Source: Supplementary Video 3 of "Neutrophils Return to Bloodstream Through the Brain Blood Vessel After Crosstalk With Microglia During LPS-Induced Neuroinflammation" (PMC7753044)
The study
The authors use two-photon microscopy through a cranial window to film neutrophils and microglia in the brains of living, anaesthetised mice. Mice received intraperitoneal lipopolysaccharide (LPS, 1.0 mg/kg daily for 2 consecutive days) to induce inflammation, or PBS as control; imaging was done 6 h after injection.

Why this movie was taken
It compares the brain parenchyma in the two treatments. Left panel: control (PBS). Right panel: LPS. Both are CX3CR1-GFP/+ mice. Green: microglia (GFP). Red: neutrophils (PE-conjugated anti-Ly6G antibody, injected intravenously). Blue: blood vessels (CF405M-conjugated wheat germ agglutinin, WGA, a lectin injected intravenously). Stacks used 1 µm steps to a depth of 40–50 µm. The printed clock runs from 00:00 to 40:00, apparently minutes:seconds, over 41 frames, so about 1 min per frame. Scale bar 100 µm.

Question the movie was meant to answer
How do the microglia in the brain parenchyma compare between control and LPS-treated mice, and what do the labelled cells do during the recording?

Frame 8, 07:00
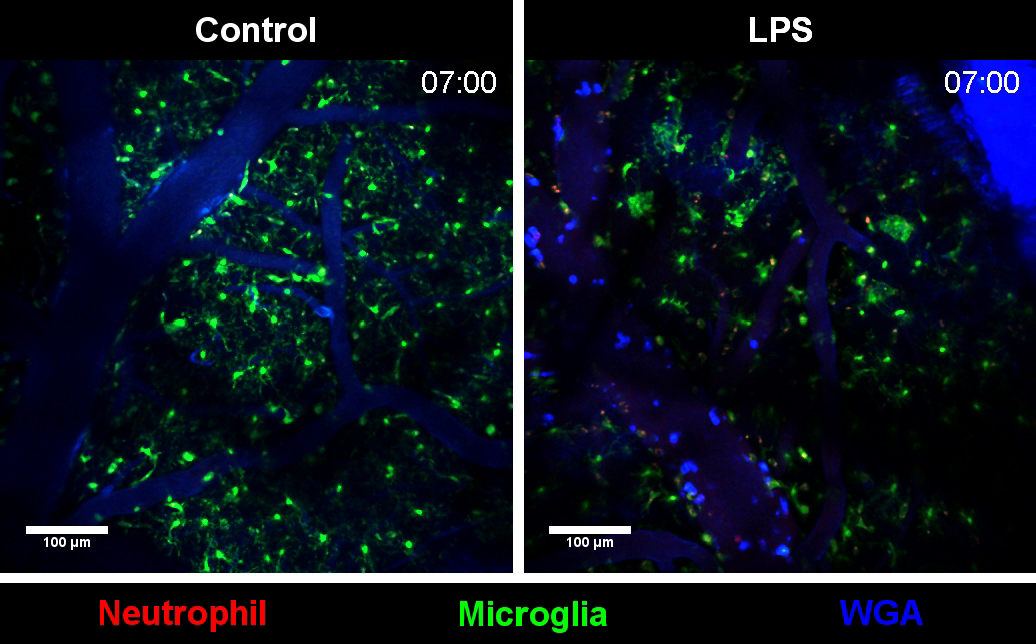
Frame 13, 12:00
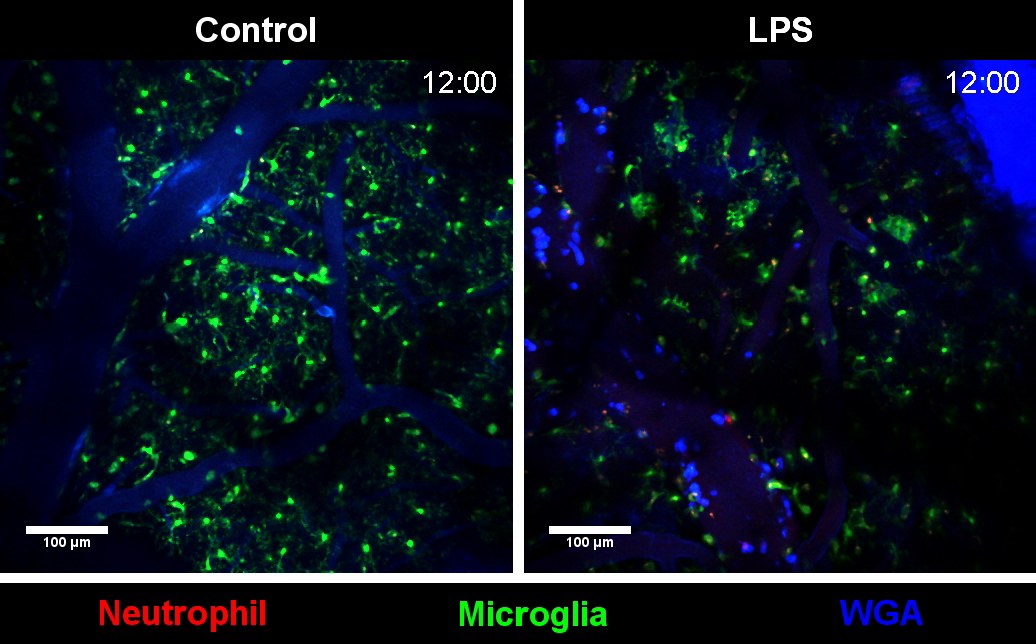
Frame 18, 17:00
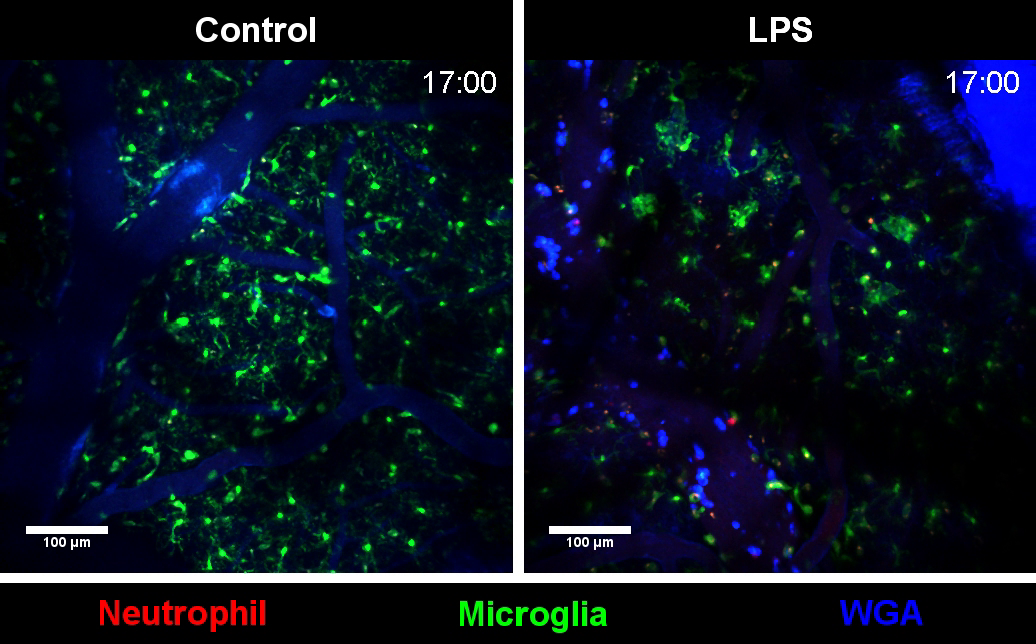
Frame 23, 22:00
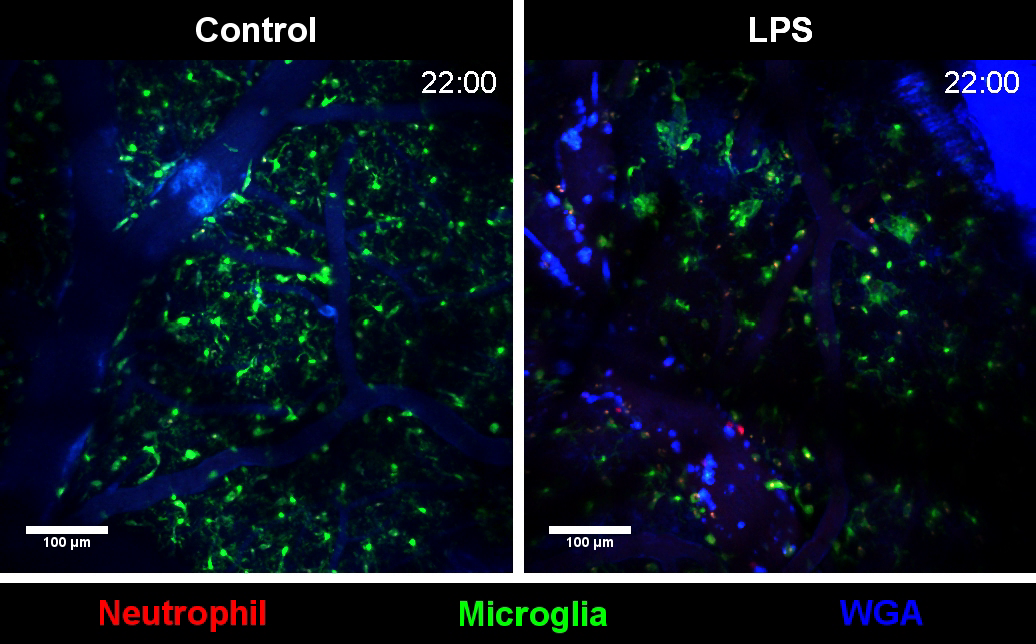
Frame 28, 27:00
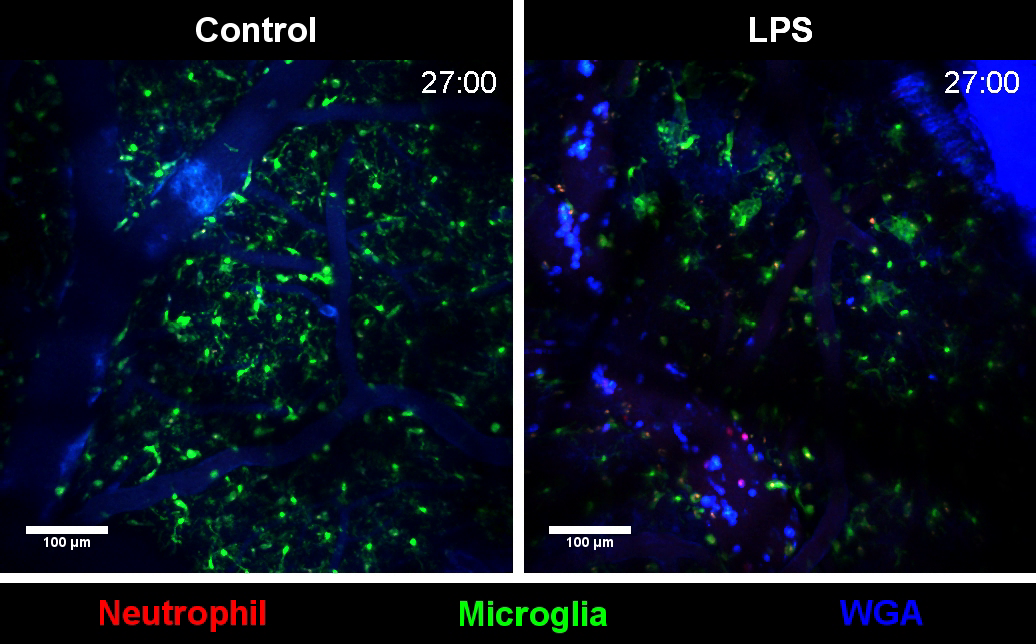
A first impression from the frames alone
WGA-bright, mostly Ly6G-poor cells accumulate about threefold within one 40 min session. Frames: a few WGA-positive cells at 00:00-02:00 become groups by 07:00 and crowd much of the visible vessel width by 31:00-32:00. They then exchange without much net gain. Most show little Ly6G, and the control field shows nothing comparable. Knowledge: LPS was given hours earlier, so steady adhesion could already have been established; a rise during imaging is unexpected. Inference: candidates are ongoing recruitment of monocytes or other leukocytes, leukocyte-platelet aggregates, slowing flow, light-induced activation of the vessel, or agglutination by WGA, a lectin that can crosslink cells.

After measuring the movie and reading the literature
Blood cells crowd one vein while filmed
In one LPS-treated mouse, lectin-bright cells and clumps, few showing the neutrophil marker, increased roughly three-fold in number in a large brain vein during 40 minutes of filming; the cause was not tested and no independent film repeats it.

Nothing here tests the cause. The file has no dextran in this strain, no monocyte or platelet label, no flow speed and no field spared the laser. The nearest available test came out against: in the dextran film of LysM-GFP mice given LPS, vessel-associated cells fell from 41 to 16. Dimming contributes, and Ly6G-poor cells could be missed.

What is seen is narrower. In one vein of one LPS mouse, lectin-bright peaks rose from 6-11 in the first eight frames to 25-36 in frames 31-41. Their area rose from 637 to 3358 pixels and ended near 2824. Clumps joined, persisted and shifted.

Depth drift was the main threat, because bone and collagen-like signals faded early and returned. Comparing frames with the same bone-edge signal, frame 1 has 6 peaks and frames 31-33 have 28, 36 and 27. So drift does not explain this vein. In the flat-depth stretch, frames 6-14, area nearly tripled but peaks went only from 11 to 16, so early growth was mainly in clump size. The second vein is weak support: matched the same way it had 22 peaks, then 33, 27 and 28. The lectin in plasma fell, which excludes a gain rise.

Few objects were Ly6G-positive: 0-2% in the upper vein, 1-6% in the lower, a minimum given colour compression. Green does not identify monocytes. Firm adhesion is not shown: frame-to-frame overlap was low early in the upper vein and fell over time in the lower. Some newcomers were dimmer than settled objects, so late staining is not fully excluded.

The control was not inert. A lectin-bright web on its large vein grew after an early fade, possibly through drift. It did not look like cell clumps, but the LPS vessel count was not repeated on it.

No independent film repeats the event: Video 4 is a crop of this one and Video 6 looks like the same field. The source paper uses this film for microglia and shows the bright cells without comment in Figures 2A and 3C.

The nearest opened paper, PMC3539661, warns that window surgery itself can make leukocytes linger in brain vessels. Left as new is only the build-up within one session. I put true leukocyte accumulation at about 65%; surgery, light or lectin acting on an inflamed vessel is the leading but untested cause.

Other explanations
The probabilities below are judgements and the mechanisms can act together, so they do not sum to one. 
(1) WGA crosslinking, 0.2: clumps occur in the one WGA field with LPS; WGA agglutinates leukaemia cells (PMC6393371, abstract). Against: no cell clumps by eye in the one control given WGA. Untested. 
(2) Window or laser injury, 0.25: rise occurs during imaging; a web also grows on the control vein. Against: no rise on vessels in the dextran LPS movie. Untested. 
(3) Monocytes: low Ly6G fits. Against: green is low in blobs (median 24-32; 90th percentile 47-82). Brighter green in large clumps may be spill; saturated bone has median 10 but 90th percentile 110. Undecided; Ly6G-low or unlabelled neutrophils remain possible. 
(4) Depth drift, 0.15 for the upper vessel, higher for the lower: see matched-depth counts. 
(5) Late dye uptake by attached cells, 0.1: most newcomers are bright, but the dimmer lower quartile (208) and saturation keep it open. 
(6) Slowing flow: not testable at 1 frame/min.

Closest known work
Nearest opened: PMC3539661 (passages), two-photon brain protocol: inflammation from window surgery makes leukocytes migrate slowly along brain vessels. Same: pial vessels, cranial window. Differs: no WGA, no LPS count over time in the passages read. PMC4102563 (passages): monocytes but not neutrophils accumulate in brain vessels in experimental malaria. Same: neutrophil-poor accumulation. Differs: malaria, days, genetic reporter. PMC9128835 (passages): adherent and crawling leukocytes in cortical venules over 30 min after microstroke. Same: behaviour and time scale. Differs: stroke, antibody label, no in-session rise in the passages read. Abstracts only: PMC8089477 (lung neutrophil clusters enlarge after E. coli); PMC4438521 and PMC4731990 (leukocyte recruitment to brain after intracerebroventricular LPS). What is left as new: only the within-session build-up of WGA-bright, Ly6G-poor objects in one vein after systemic LPS; I did not find it in 7 searches of open papers.

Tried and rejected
Gain rise, repeated frames, lateral drift and depth drift as sole cause in the upper vessel rejected. Video 4 as a repeat rejected: it is a crop. Lower vessel as a clean two-fold repeat withdrawn after depth matching. Green as a monocyte marker inconclusive. Central-region area (about 430 to 1000 px at peak, then 810) not used: it mixes vessels and parenchyma. Video 1 control: 10 to 13 GFP cells by fixed threshold but 19 to 45 by local contrast, so a rise in PBS is not excluded. Scale-bar detection failed, so no exact micrometre sizes are claimed.

